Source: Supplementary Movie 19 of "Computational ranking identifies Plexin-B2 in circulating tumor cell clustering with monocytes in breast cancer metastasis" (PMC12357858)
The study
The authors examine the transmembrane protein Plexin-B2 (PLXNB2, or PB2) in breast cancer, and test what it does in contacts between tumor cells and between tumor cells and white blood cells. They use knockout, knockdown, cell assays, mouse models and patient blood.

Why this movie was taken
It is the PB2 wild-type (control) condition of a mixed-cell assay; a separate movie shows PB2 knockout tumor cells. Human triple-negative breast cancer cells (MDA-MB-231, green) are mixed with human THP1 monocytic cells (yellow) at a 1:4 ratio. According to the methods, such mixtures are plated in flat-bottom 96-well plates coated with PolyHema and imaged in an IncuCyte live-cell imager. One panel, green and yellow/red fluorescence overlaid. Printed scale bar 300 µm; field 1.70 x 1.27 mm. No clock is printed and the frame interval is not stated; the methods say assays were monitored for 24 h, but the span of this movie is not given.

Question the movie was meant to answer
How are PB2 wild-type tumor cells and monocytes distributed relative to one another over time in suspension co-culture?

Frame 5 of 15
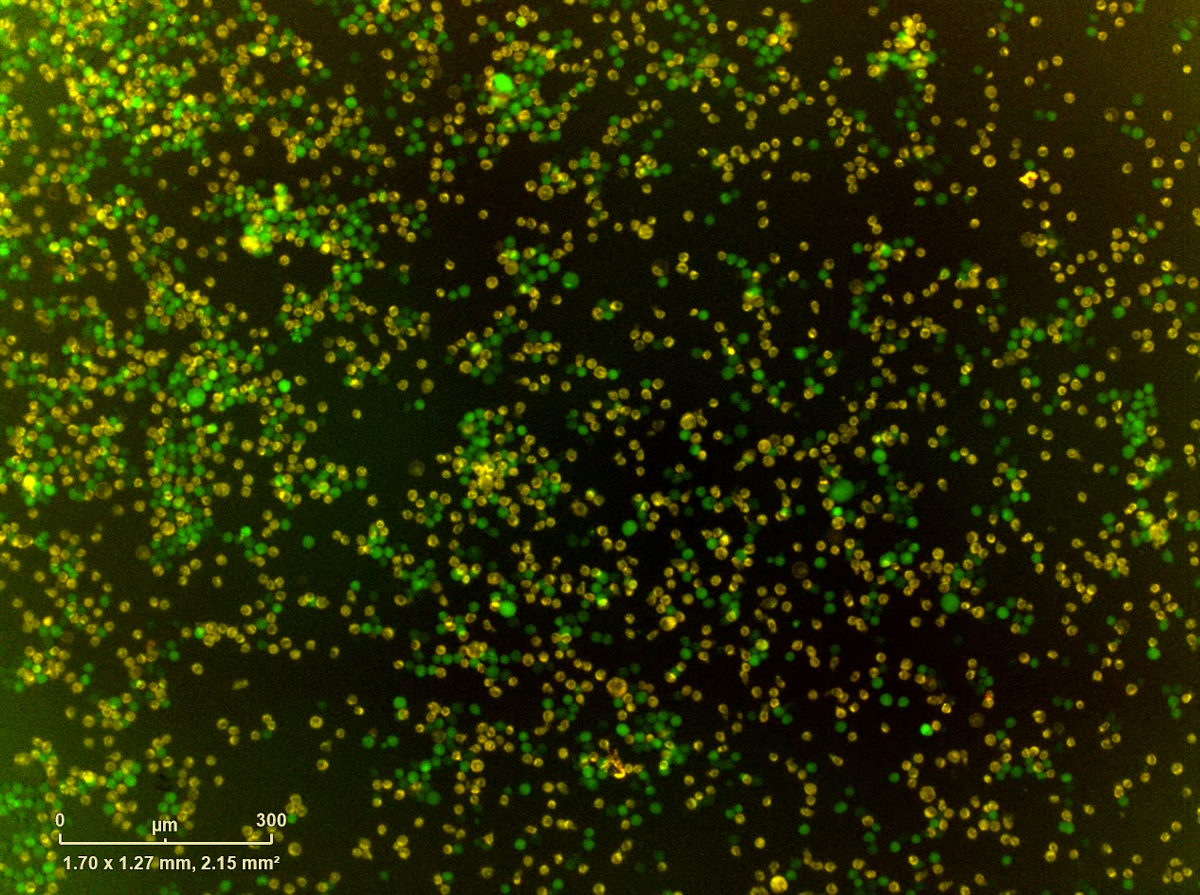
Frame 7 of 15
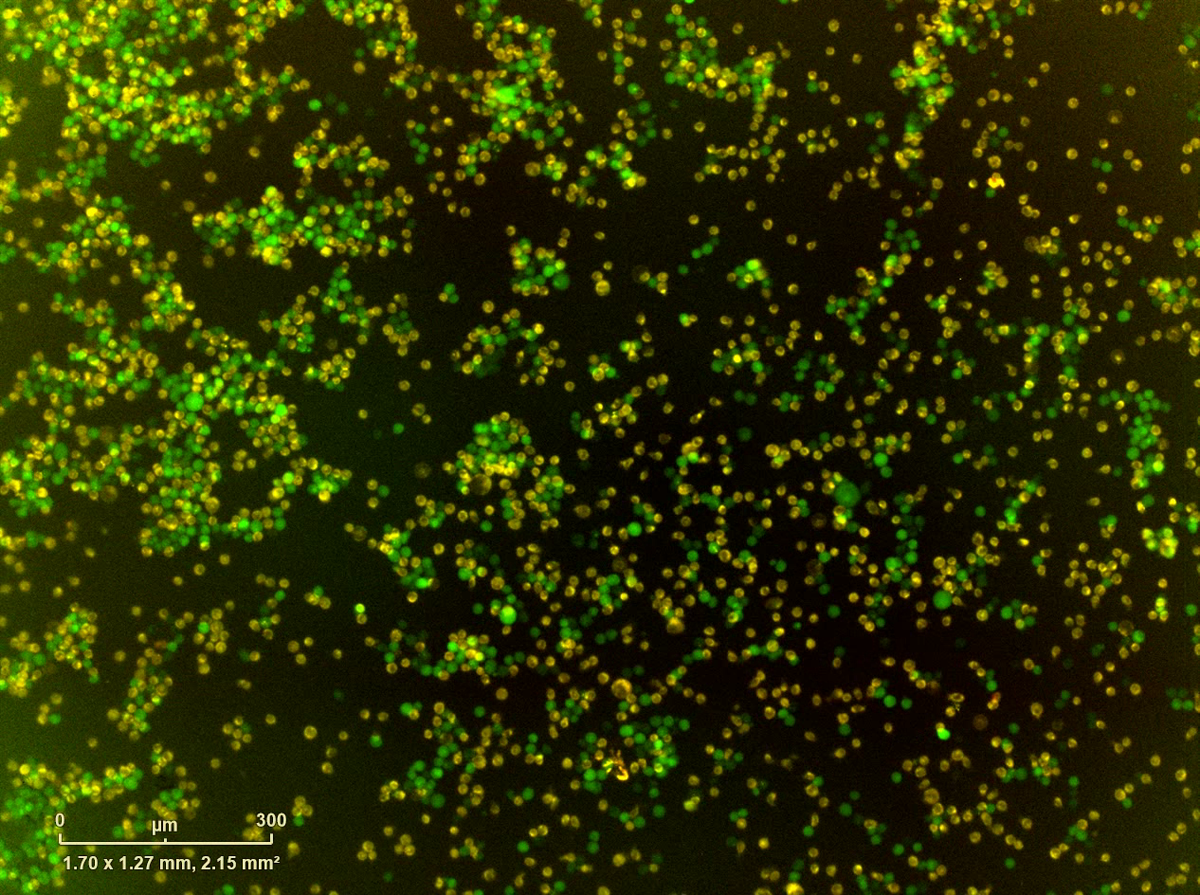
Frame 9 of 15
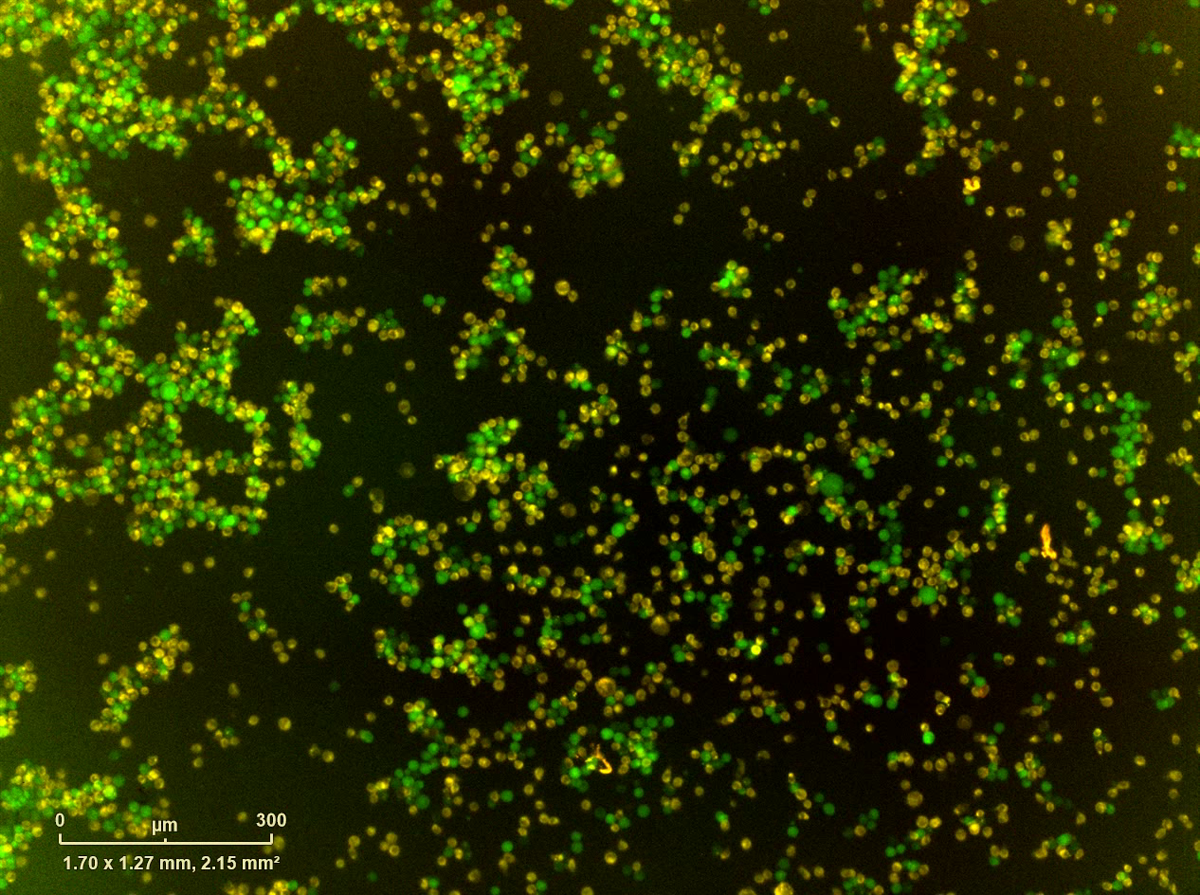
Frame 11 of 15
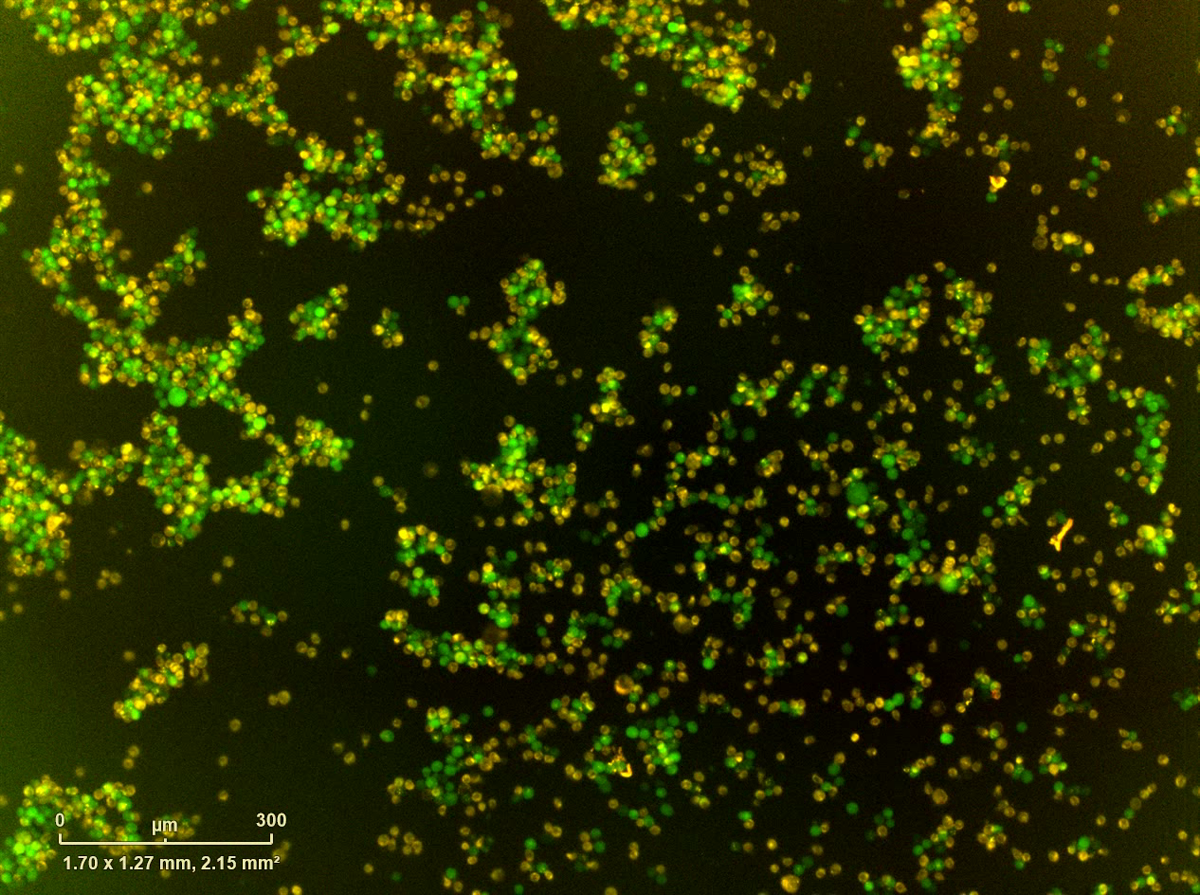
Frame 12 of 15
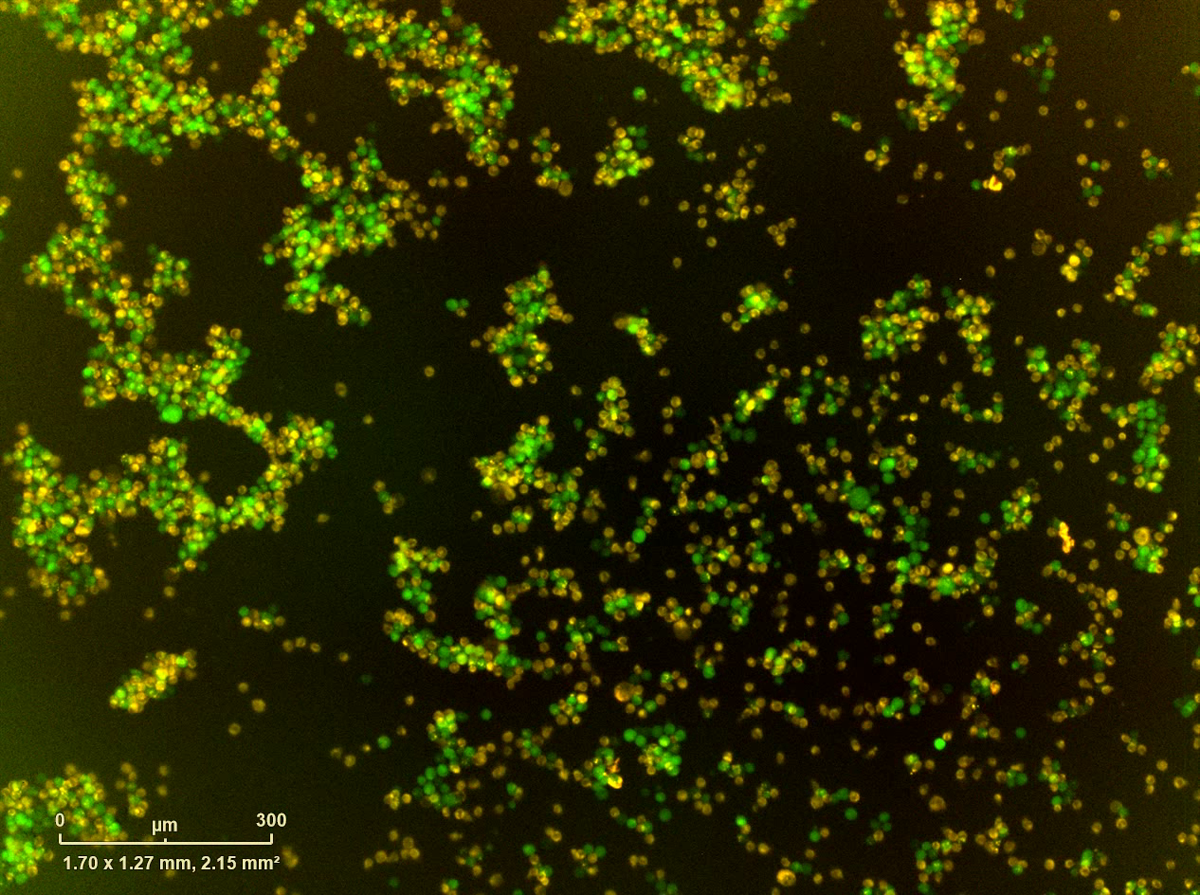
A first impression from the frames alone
Two regimes in one well: a coarsening network on one side and a nearly arrested population of singles and small groups on the other. At frames 4-5 the central and lower-middle area holds many closely spaced cells, not just a few. By frames 11-14 the upper-left cells have drawn into thick strands with almost empty lanes, while this area still holds mostly singles and small groups. Its groups enlarge mainly late and near its upper and outer margins. Collision frequency should scale with density, but the contrast looks larger than a modest density difference would suggest. Aggregation may have a local threshold: once cells form a connected patch it can contract as a network, and below that connectivity it stalls. The time since contact and the tumor-cell fraction may also differ between regions. This matters for comparing wild type with knockout, because a small density difference could be amplified into a large difference in clumping.

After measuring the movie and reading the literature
One patch of a well clumps unusually slowly
In one culture well, mixed tumor cells and monocytes gathered into thick strands on one side, as crowding alone would predict, while a central patch clumped more slowly than its crowding predicts, for a reason the movie cannot show.

First, the limits. This is one field of one well, the slow region was outlined after viewing, and what makes it slow could not be tested.

The first reader described a coarsening network at upper left and a nearly arrested population in the centre and lower middle. The contrast is real. Between frames 5 and 14 the number of separate clumps fell 68% at upper left (9 tiles), 59% in the rest (19 tiles) and 27% in the central patch (12 tiles). 'Nearly arrested' is too strong: single cells there still fell from 44% to 31%. Nor is it crowded against sparse, because the less crowded top-middle strip lost over half its clumps (118 to 54), although its median late clump was smaller than the patch's.

Does density explain it? A uniform rule of random motion and sticking, started from the real frame-5 positions, reproduced the upper left (ratio 0.31-0.34, observed 0.32) but not the patch (0.43-0.44, observed 0.73) in 20 of 20 runs. So the reader was right that the contrast exceeds the density difference, but the excess is slowness in the patch, not runaway clumping at upper left. A search over all rectangles still finds a slow patch, with optimistic p values because neighbouring tiles are related.

The proposed density threshold is not supported: no hinge is needed, and tiles of equal cover behaved differently. Tumor fraction and arrival time added nothing. Fold growth itself was not significantly tied to cover (p 0.15), so part of the size-density link was inherited from clumps present at frame 5.

Steady flow was not seen in frames 5-14. Moderately spaced cells moved less in the patch in 9 of 9 frame pairs, but the most isolated cells did not, so motion may be partly a consequence. Patchy coating, bottom shape or uneven landing remain the likeliest causes, by inference.

A weaker slow patch appears in wild-type Movie 23 (1.4-fold), a slight one by area only in knockout Movie 25 (1.2-fold), and none in knockout Movie 20. Figures 5, S8 and S9 show averages, not regions. The nearest work opened studies tumor aggregation against density in gel.

As a caution, the wild-type fields hold over twice as many cells as the knockout fields in both pairs counted, and growth at the few shared densities was no greater in wild type. With 4-5 tiles per group this does not test the paper's replicated result. A density series in both genotypes, imaging whole wells, would.

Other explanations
1. Local connectivity threshold (the reader's idea), about 10%. Needed tests: a hinge in size against density, and equal density giving equal outcome. The hinge did not improve the fit (AIC -27.9 v -28.0) and equal-cover tiles behaved differently. 40 tiles from one well give low power; a density series was not available.
2. Density alone, about 15%. Explains upper left; fails for the core in 20 of 20 runs.
3. Lower cell motion in the core as a cause, about 35% as a contributor. For: cells over 18 px from a neighbour moved over 8 px or were lost in 24% of 579 core steps v 45% of 802 elsewhere, in 9 of 9 frame pairs and at matched local counts; mobility v density-corrected clump size rho 0.44. Against: over 30 px apart there is no difference (0.41, n=17; 0.42, n=106), and over 26 px matched core cells moved further (4.3 v 3.1 px), so it may partly reflect capture by clumps. With mobility measured in the tile alone the link was not significant (rho 0.23, p 0.17). In Movies 20, 23 and 25 the size link was absent (rho 0.07-0.12), though mobility did track loss of clumps in 20 (-0.54) and 23 (-0.39), not 25.
4. Steady flow, under 10% for frames 5-14: mean residual vectors 0-3.5 px v rms 5-9 px, neighbour correlation -0.02 to 0.04. Frames 1-4 not tested.
5. Tumor fraction or arrival time: no effect detected.
6. Imaging artefact, under 5%: cells resolved in both areas.

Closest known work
Nearest: PMC4607978 (opened). Tumor cell clusters in 3D gel, including a test with MDA-MB-231; states that random aggregation should speed up with density but finds timing independent of density and explains it by chemotaxis. Same: clump kinetics against density. Differs: gel, days, single cell type, no regional comparison.
PMC7367344 (opened): colloid gelation as a percolation process; physical precedent for a connected sticky network, no cells.
PMC7847029 (opened): MCF-7 clustering on non-adhesive surfaces; no regional or density comparison in the passages read.
PMC12357858 (source, opened): WT v KO averages only.
Left as new: only a measured slow patch in one well that a uniform sticking rule does not reproduce.

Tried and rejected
Centre-linking clump sizes undercount in thick strands; whole-clump areas let one network dominate many tiles; both replaced by clumps cut at tile borders. Block matching for flow failed in restructuring areas; replaced by single-cell matching. The claim that low mobility causes the slow patch was dropped after the strict isolation check.
Frame-5 upper-left patch: 110,000 um2 against 9,900-14,600 um2 in 4 random placements at matched cover and smoothed local density, so cells there were already clumped beyond chance before the window analysed.
WT v KO side check: Movie 19 has 2319 cells in frame 5, KO Movie 20 has 1059; pair 23/25 has 1795 and 735 in frame 2. Where cover overlaps (0.15-0.20, 5 tiles each) clumps grew 1.27-fold in 19 and 1.42-fold in 20; in 23 and 25, 1.03-fold and 1.18-fold (5 and 4 tiles). One field per condition; a difference at high density could not be tested because the KO fields have almost no dense tiles.

